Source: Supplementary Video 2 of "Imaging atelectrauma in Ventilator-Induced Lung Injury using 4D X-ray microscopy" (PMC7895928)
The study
The authors use synchrotron phase-contrast CT in anaesthetised, mechanically ventilated New Zealand White rabbits, held upright, to map airspace opening (recruitment) and closing (derecruitment) within a breath, and compare the maps with histology. Lungs were injured by saline lavage (surfactant depletion) and then injurious ventilation.

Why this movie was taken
It is the example opening/closing map, for Rabbit-1 after injury, scanned under protective ventilation (tracheal pressure about 5 to 25 cmH2O). Grey: CT slice of the chest, air dark, soft tissue lighter. Green: voxels changing from non-aerated to aerated between consecutive time frames; red: the reverse. Colours are a 2D projection of a 3D map and are not cumulative. Only the left lung was analysed; the right was discarded because the diaphragm and stomach were in the field. Projections from a roughly 30 min scan were sorted by ECG phase into one respiratory cycle, with phases about 150 ms apart; no clock is printed, and file frames may not match phases one to one. Scale bar 5 mm.

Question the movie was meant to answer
Where in the lung, and when in the respiratory cycle, do airspaces open and close?

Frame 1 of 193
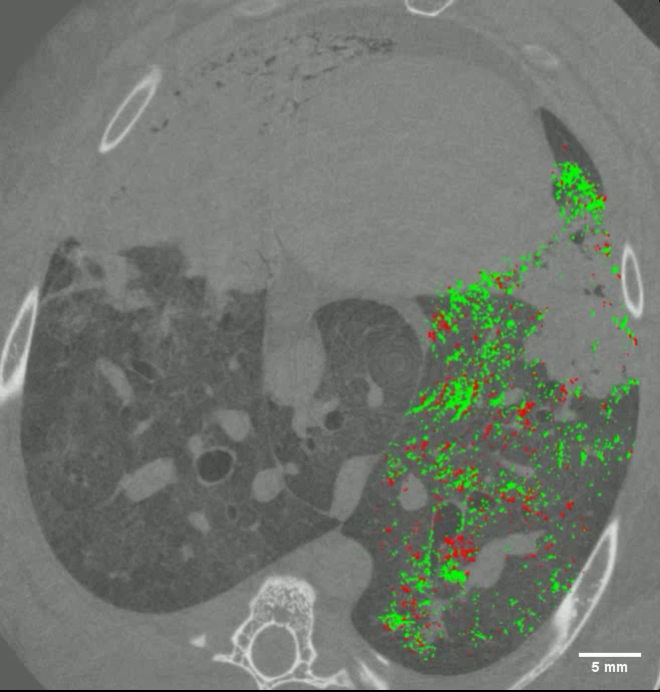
This rabbit's lungs exchange gas in alveoli fed by branching airways, with pulmonary surfactant lowering surface tension so that small airspaces stay open as pressure falls at end-expiration. Saline lavage strips surfactant, and injurious ventilation adds further damage, so unstable airspaces can collapse or flood and reopen only when pressure exceeds their opening threshold. Repeated reopening strains the epithelium, the proposed basis of atelectrauma. The experiment asks where and when this happens between about 5 and 25 cmH2O, even under protective settings.

The left lung is already unevenly injured: most of its dorsal parenchyma is aerated around vessels and bronchi, but a dense lateral region beside the rib holds only small air pockets, consistent with collapsed or flooded tissue. Opening outweighs closing now, so the lung is probably inflating. Recruitment clusters just behind the air-filled ventral tip, which is itself unmarked, along the medial-ventral lung and in dorsal patches, while the dense core barely responds, suggesting it is shut at this moment. Closing voxels are interspersed, so neighbouring units may be out of step, though tissue sliding between phases could mimic some switching. The map projects the lung's depth, so marks need not lie in this slice. The unmarked right lung was not analysed.

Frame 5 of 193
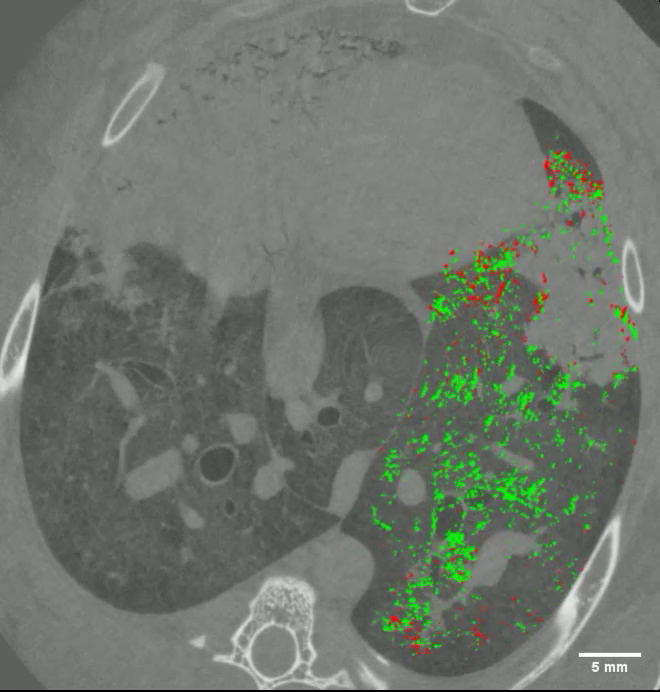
The left lung is now opening more uniformly through its central and dorsal parenchyma, while the ventral zone has become mixed. Around the large bronchi and vessels, closing has largely faded and recruitment dominates; a patch beside the large dorsal vessel that was mostly closing is now opening. Just behind the ventral tip, where marks were almost purely recruiting, and along the medial-ventral margin, opening and closing are now interleaved.

The ventral tip reaches about 0.7 mm further forward and the neighbouring rib shifts about 0.4 mm while the vertebra stays put, consistent with inflation. Regions probably open out of step because they differ in opening pressure and in the resistance of the airways feeding them. The ventral mix could reflect air moving between neighbouring units, but lung sliding through the plane could also produce paired signals, and opening traced along a bronchial wall may be the wall moving.

The dense lateral core still barely recruits. A slit of air now visible inside it could be an airway opening or one carried into the slice.

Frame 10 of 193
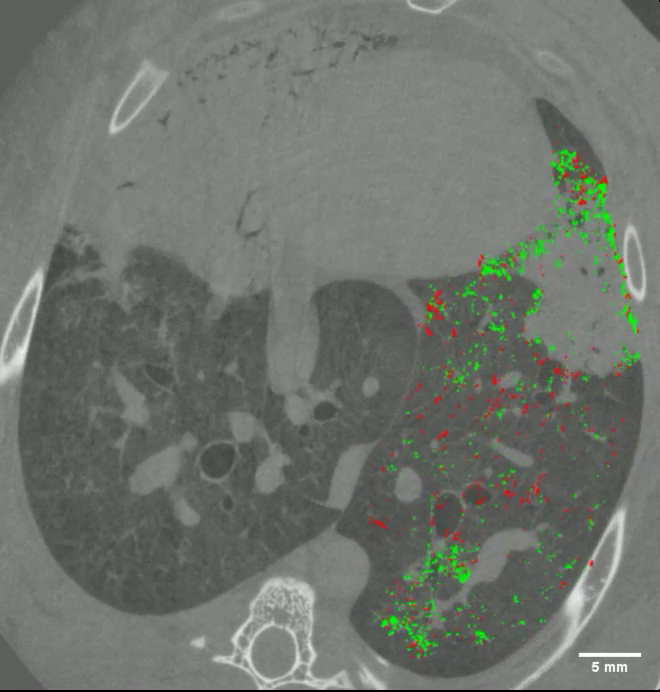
Recruitment is moving from the central lung to the edges of the collapsed tissue, as expected if the remaining closed units need higher pressure. Around the large bronchi and vessels, dense opening has given way to sparse, mixed signals with scattered closing, and the opening area overall has halved. That central parenchyma was already air-filled in this slice, so its earlier marks may be alveoli crossing the aeration threshold, or units at other depths, rather than solid tissue reopening here. Opening now concentrates between the ventral tip and the dense region, along its rib-side border and the medial-ventral margin, and persists in the dorsal-medial lung, where closing had been mixed in.

The rib beside the dense region moves about 1 mm further forward, so inflation continues, yet the ventral tip hardly advances and the diaphragm border slips back about half a millimetre. Something besides the ventilator is therefore moving the lung base, probably the heartbeat. The dense region's rim may be peeling open as aerated neighbours pull on it, but a moving tissue boundary could give a similar signal. Central closing could reflect air redistributing between units; some outlines a bronchus, so wall motion contributes.

The dense core still shows little opening. Its air slit has gone, making a stable airway opening less likely than passage through the slice or brief patency.

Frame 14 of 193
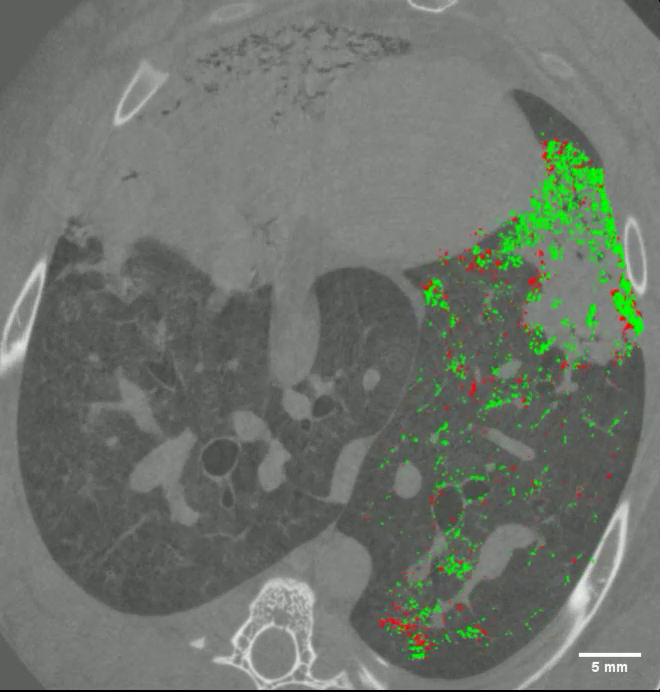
Recruitment now surges through the unstable ventral lung, probably because rising airway pressure is reaching the opening threshold of many units there. Opening that was patchy becomes nearly continuous from just behind the ventral tip to the collapsed region and along its rib-side border, and the opening area nearly doubles within one phase step. Solid tissue still shows between the marked voxels: in the uncoloured version of this slice, air fills only about 17% of this band, hardly more than a phase ago. The picture therefore does not yet confirm the gain the map marks, as would happen if each map shows the step about to occur. The lung does push further forward. Such a burst could be an avalanche, in which one reopened airway exposes the units beyond it to pressure, or simply faster inflation.

The dense core is no longer wholly unresponsive: a few small patches open inside it, though most stays solid. Its medial edge now pairs closing with opening further dorsally, as expected if the whole mass shifts forward, so my "peeling" rim is better supported on the ventral and rib sides. Central closing has largely given way to sparse opening, whereas closing has appeared in the dorsal-medial lung, so injured regions still respond out of step.

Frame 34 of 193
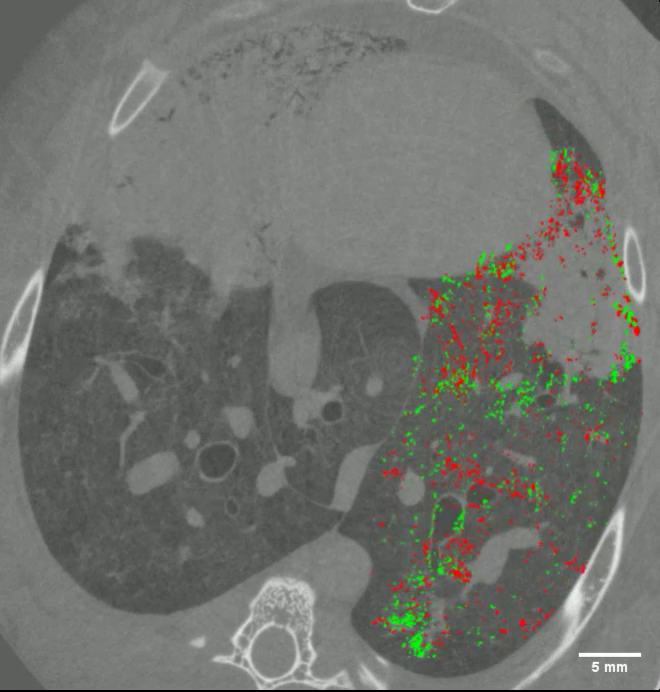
The lung has passed from inflation into deflation, and the ventral units that opened last are among the first to close. Recruitment peaked just after the previous note, when more patches opened inside the dense region. Solid tissue really gained air: in the uncoloured version of this slice, the band behind the ventral tip goes from about 17% air to about half at peak inflation, then back to about 14% now. Closing first took the ventral band, the rib-side rim and the patches in the dense region, together with a patch of dorsal-medial lung that had also opened strongly at the surge, and then spread through the central and remaining dorsal lung. The tip retracts and dense tissue again reaches further ventrally. This last-in, first-out order suggests that these units need high pressure to open and, with surfactant depleted, cannot stay open as pressure falls, so their walls may be strained anew with each breath.

Parts of the dense region probably cycle near peak pressure too, although the projection may place deeper units over it and most of it stays solid.

Ventral closing is now sparse, probably because few open units remain there. Changed vessel profiles show tissue sliding through the slice, so some mixed central signals, and the present dorsal-medial opening, may be motion rather than reaeration.

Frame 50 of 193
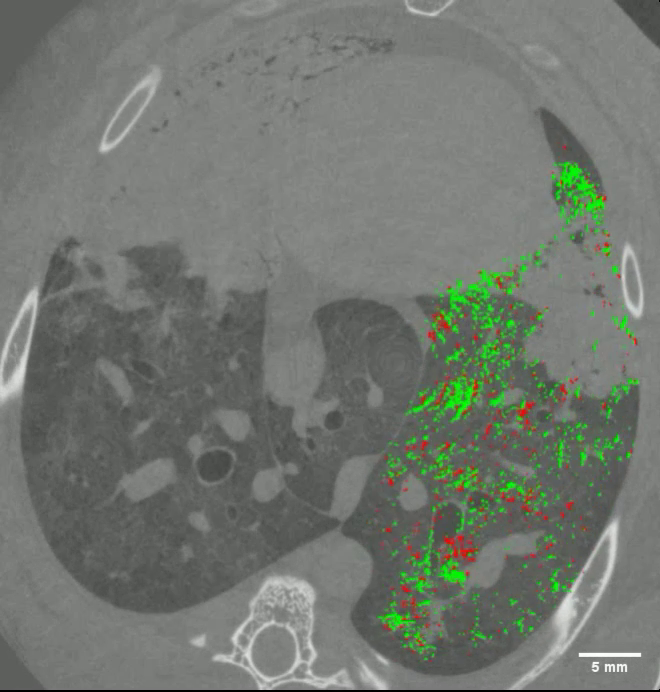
The lung has finished deflating and stands at its smallest, and airspace signals swing back and forth on the way there rather than simply closing. The ventral tip ends about 0.8 mm further back and the diaphragm-side tissue reaches further dorsally, yet the medial-ventral lung goes from net closing to mixed opening, back to closing, then to the strong opening seen now. The streaked patch beside the mediastinal border reverses in place, and the zone behind the ventral tip follows a similar pattern. The lung's position and its marks now match my first note, so the sequence has come back to its start and the strong opening marks the next inflation beginning.

The heartbeat probably drives the swings. The diaphragm border moves ventrally in one phase and dorsally in the next, by 1 to 2 mm, while the rib moves smoothly. Two phases last about 300 ms, close to the beat of other anaesthetised rabbits at about 220 to 240 per minute [PMC3334795]. Each beat could move small volumes of gas or merely displace tissue; the streaked patch is air-filled in the pictured slice at every phase, which favours displacement.

The dense region recruits little at this lower volume. Its air slit reappears in both closing-dominated phases and vanishes between them, favouring rhythmic passage through the slice over airway reopening. Some earlier out-of-step signals that I attributed to differing opening pressures may share this cause.

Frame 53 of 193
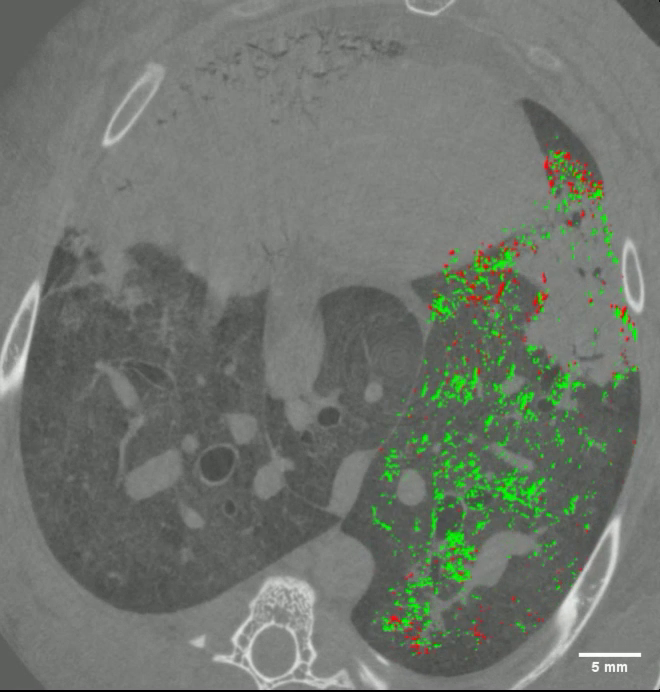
The lung is now visibly inflating, and its central and dorsal airspaces mark opening first, probably because their alveoli need the least pressure to fill. The ventral tip now reaches further forward and the diaphragm-side tissue gives way ventrally. Closing fades around the large bronchi and vessels, and the patch beside the large dorsal vessel switches from closing to opening. The zone behind the ventral tip and the medial-ventral margin, more uniformly opening a phase ago, become mixed, perhaps because their units need more pressure or because the heartbeat still displaces them.

This phase and the one before it repeat the pattern in my first two notes, positions included, so the movie is replaying its single reconstructed cycle; the match is not independent evidence of breath-to-breath reproducibility.

The dense core still recruits little. Its air slit returns, now with opening dominant, so it is not tied to closing; passage through the slice remains likely.

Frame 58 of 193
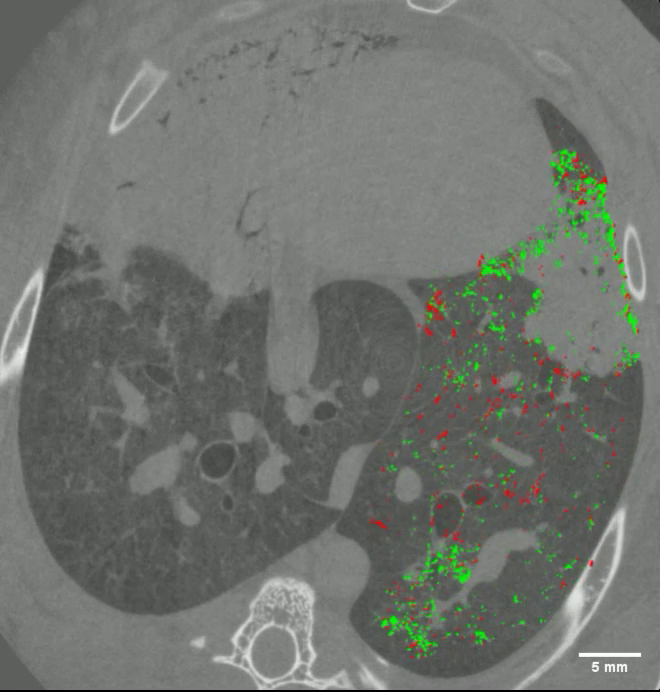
The lung is still inflating, and recruitment again shifts from the central parenchyma to the margins of the collapsed region. The ribs move further forward, although the ventral tip hardly advances and the diaphragm border swings back dorsally, probably with the heartbeat. Opening thins around the large bronchi and vessels but strengthens between the ventral tip and the dense mass and along its rib-side rim, as expected if those units need more pressure. This distribution and the tissue positions match my third note, as expected from a replay of the same reconstructed cycle.

The quieter central lung need not have stopped filling: the map marks only voxels crossing the aeration threshold, so alveoli already open could keep expanding unmarked. Some closing marks fall within bronchial lumens that are plainly air-filled here, so they probably come from other depths or moving walls. That weakens my earlier suggestion of air redistributing between central units.

Opening persists beside the large dorsal vessel and dorsal-medially, perhaps because injured units there recruit over a wider pressure range. The dense core remains mostly shut.

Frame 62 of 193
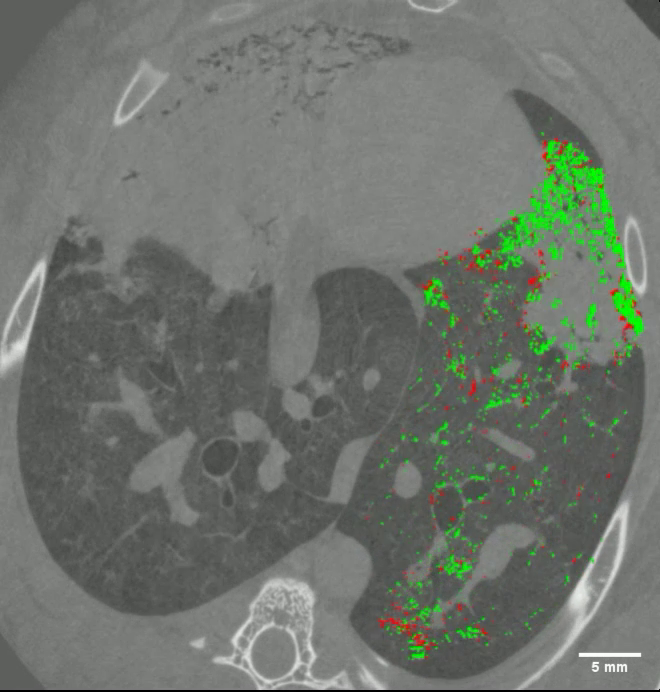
Rising pressure again recruits the unstable ventral lung in a burst, with opening becoming nearly continuous around the ventral side of the collapsed mass and down its rib-side rim, while small patches open within it. The pattern and tissue positions match my fourth note, so this is the same surge replayed. Since that one cycle combines projections from many breaths, a burst this distinct suggests that these units reopen at a similar point in most breaths, exposing the same walls to repeated strain.

The extreme ventral tip is already dark and largely unmarked. The unstable units instead form a band between aerated lung and solid tissue, where stress from open neighbours is probably concentrated.

The medial-ventral patch beside the mediastinal border flips from closing to opening while dorsal-medial closing increases, which could reflect cardiac displacement. The large bronchi remain air-filled as closing marks largely leave their lumens, so those marks did not report closure of these airways.

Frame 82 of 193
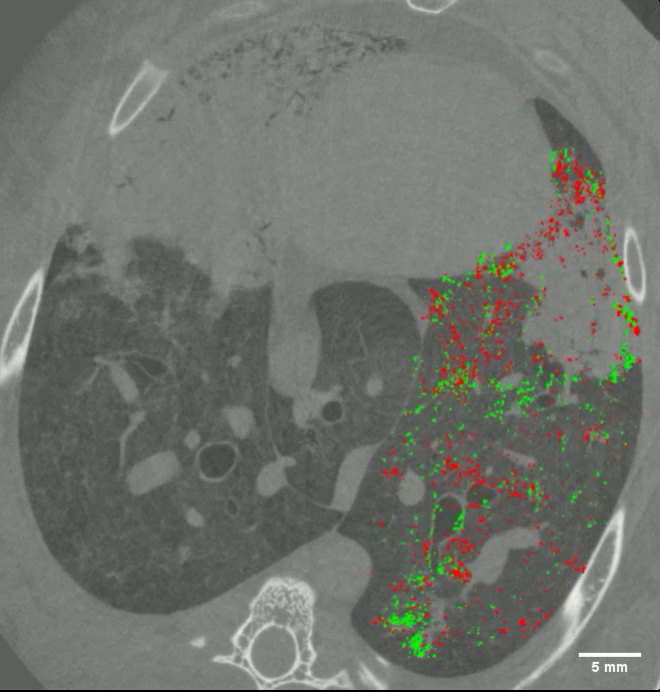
The surfactant-poor ventral lung has finished its recruitment surge and collapsed again as the lung deflates. Opening peaked just after the previous note, then closing swept the same ventral band, rib-side rim and islands within the dense mass before spreading through the central and dorsal lung. Solid tissue again fills most of that band, and the pattern matches my frame 34 note, so this is the same deflation replayed.

Several islands in the dense mass close almost where they opened, which favours real local cycling over tissue sliding past, though depth projection still blurs their position. A few small air pockets persist in the re-solidified tissue; they may be airways or trapped gas surrounded by closed or flooded alveoli.

The dorsal-medial lung first keeps step with the ventral band: it opens strongly at the surge and starts closing with it, and its hazy tissue clears near peak inflation and thickens again, so part of it may also recruit late and collapse early. It then departs from the band, reopening now while the lung still shrinks. Cardiac or tissue displacement probably contributes to that reversal, since vessels there also slide through the slice, which weakens my suggestion that its units recruit over a wider pressure range.

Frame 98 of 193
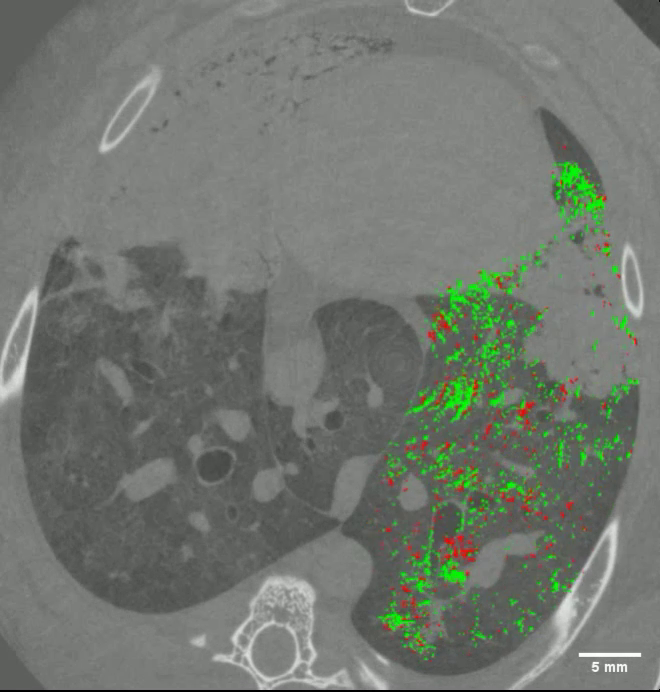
The injured lung finishes deflating and sits at end-expiration, about to refill. Its ventral tip and diaphragm border end at their most dorsal positions, and solid tissue occupies the ventral band. On the way, the medial-ventral lung goes from closing to mixed opening, to closing, then to the strong opening seen now, matching frame 50, so this is the same cycle again.

The diaphragm border swings with those reversals, by 1 to 2 mm: it lies further ventrally in the closing phases and dorsally in the opening ones. Each map therefore shows the change from the pictured phase to the next. This explains why opening dominates while the lung is drawn at its low point: the marks report the coming step.

The dense mass's air slit appears in the ventral positions and is lost in the dorsal ones, supporting passage through the slice. The patch beside the large dorsal vessel often reverses opposite to the medial-ventral lung, suggesting cardiac displacement rather than true collapse and reopening.

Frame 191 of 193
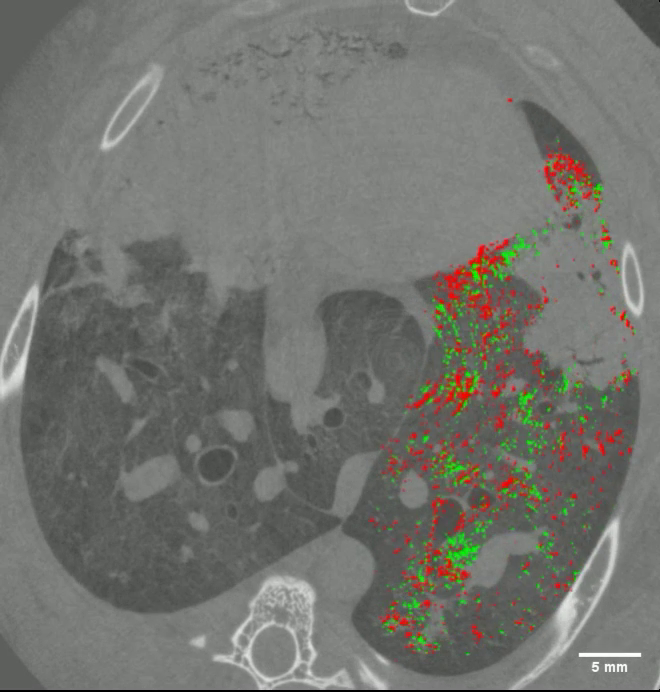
The injured lung has by now been shown through nearly two more replays of its cycle, each with the same ventral recruitment surge and early collapse, and is again late in deflation, one small swing before its low point. Its ventral tip and diaphragm border lie further ventrally than in the previous note, by about 0.6 and 2 mm, while closing now dominates behind the tip and along the border. This supports reading each map as the coming step: as the border moves back dorsally, voxels along it lose air. The streaked patch beside the mediastinal border flips from opening to closing, while the patch beside the large dorsal vessel does the reverse. Such opposed switching while the ribs barely move fits cardiac displacement better than widespread alveolar collapse.

The dense mass again shows its air slit, as expected in the ventral position, so passage through the slice remains likely. Two small air pockets near the rib persist in both phases, perhaps patent airways within collapsed or flooded tissue.

Within this replayed cycle, the strongest case for true reopening remains the ventral band and rib-side rim near peak inflation, where solid tissue visibly regained and then lost air; low-volume flicker is weaker evidence of atelectrauma.

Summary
Lung units stay open when distending pressure and surfactant offset surface tension. In this injured left lung, most central and dorsal tissue stays aerated, while a dense lateral mass, collapsed or flooded, barely responds for most of the breath. As inflation begins, opening dominates around the central bronchi and vessels (frames 5, 53), then shifts to the mass's margins (10, 58). It surges through a ventral band and rib-side rim (14, 62) and peaks one phase later, with small islands opening inside the mass. In deflation, that band closes first, with a dorsal-medial patch, and closing then spreads centrally and dorsally (by 34, 82). Opening and closing alternate near end-expiration (50, 98, 191), partly because the heartbeat probably moves the lung: the diaphragm border swings back and forth every two phases (about 300 ms) throughout the breath. Surfactant loss plausibly explains why late-opening units close early. Twelve phases repeat exactly every 48 frames, so one reconstructed cycle is replayed four times. At about 150 ms per phase it lasts about 1.8 s, but no clock or pressure trace times these events exactly. Each map marks the change from the pictured phase to the next.

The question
The movie answers this partly. The clearest cycling lies in the ventral band between the aerated tip and the dense mass, and along its rib-side rim. These units open in later inflation (frames 14, 62) and close from the first phase of deflation (22, 70). The solid tissue itself gains and loses air: in the paper's uncoloured movie of the same slice, air fills roughly 9% of the band at end-expiration, half at peak, and 8 to 10% late in deflation. Opening dominates the first five phases and closing all but one of the other seven, yet both are marked in every phase. Central and dorsal airspaces mark opening earlier (5, 53), but the central lung is air-filled in this slice throughout, so those marks may reflect other depths, threshold crossing or motion. Low-volume switching (191, 1) is also less certain because tissue displacement could mimic it. Real asynchrony remains possible: earlier imaging of lavaged rabbits found neighbouring airspaces opening and closing at the same time [PMC13156363]. Depth projection blurs location, opening pressures cannot be read, and replayed cycles are not independent. One left lung cannot show how general the pattern is, and strain or injury was not measured.

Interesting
1. The extreme ventral tip stays air-filled while the band behind it cycles. Open neighbours may concentrate stress there, or its airways may close more readily. I am confident of the pattern, not the cause. Stepped end-expiratory pressures, regional strain maps and matched histology would test this.

2. Near end-expiration, patches beside the mediastinal border and the large dorsal vessel reverse in opposite directions while the ribs barely move (191, then 1). Heartbeats may displace tissue or shift gas between units. Displacement seems likelier; my confidence is moderate. Registering tissue in 3D before mapping, and imaging cardiac phases during a breath-hold, could separate these.

3. Small air pockets near the rib persist inside the dense mass at low volume (53, 191). They could be patent airways leading to flooded alveoli, or gas trapped behind closed airways. My confidence is low. Airway collapse with gas trapping has been imaged in this kind of rabbit model [PMC13156363]. Tracing the pockets to the bronchial tree in 3D, then stepping pressure and checking histology for alveolar fluid, would distinguish these.

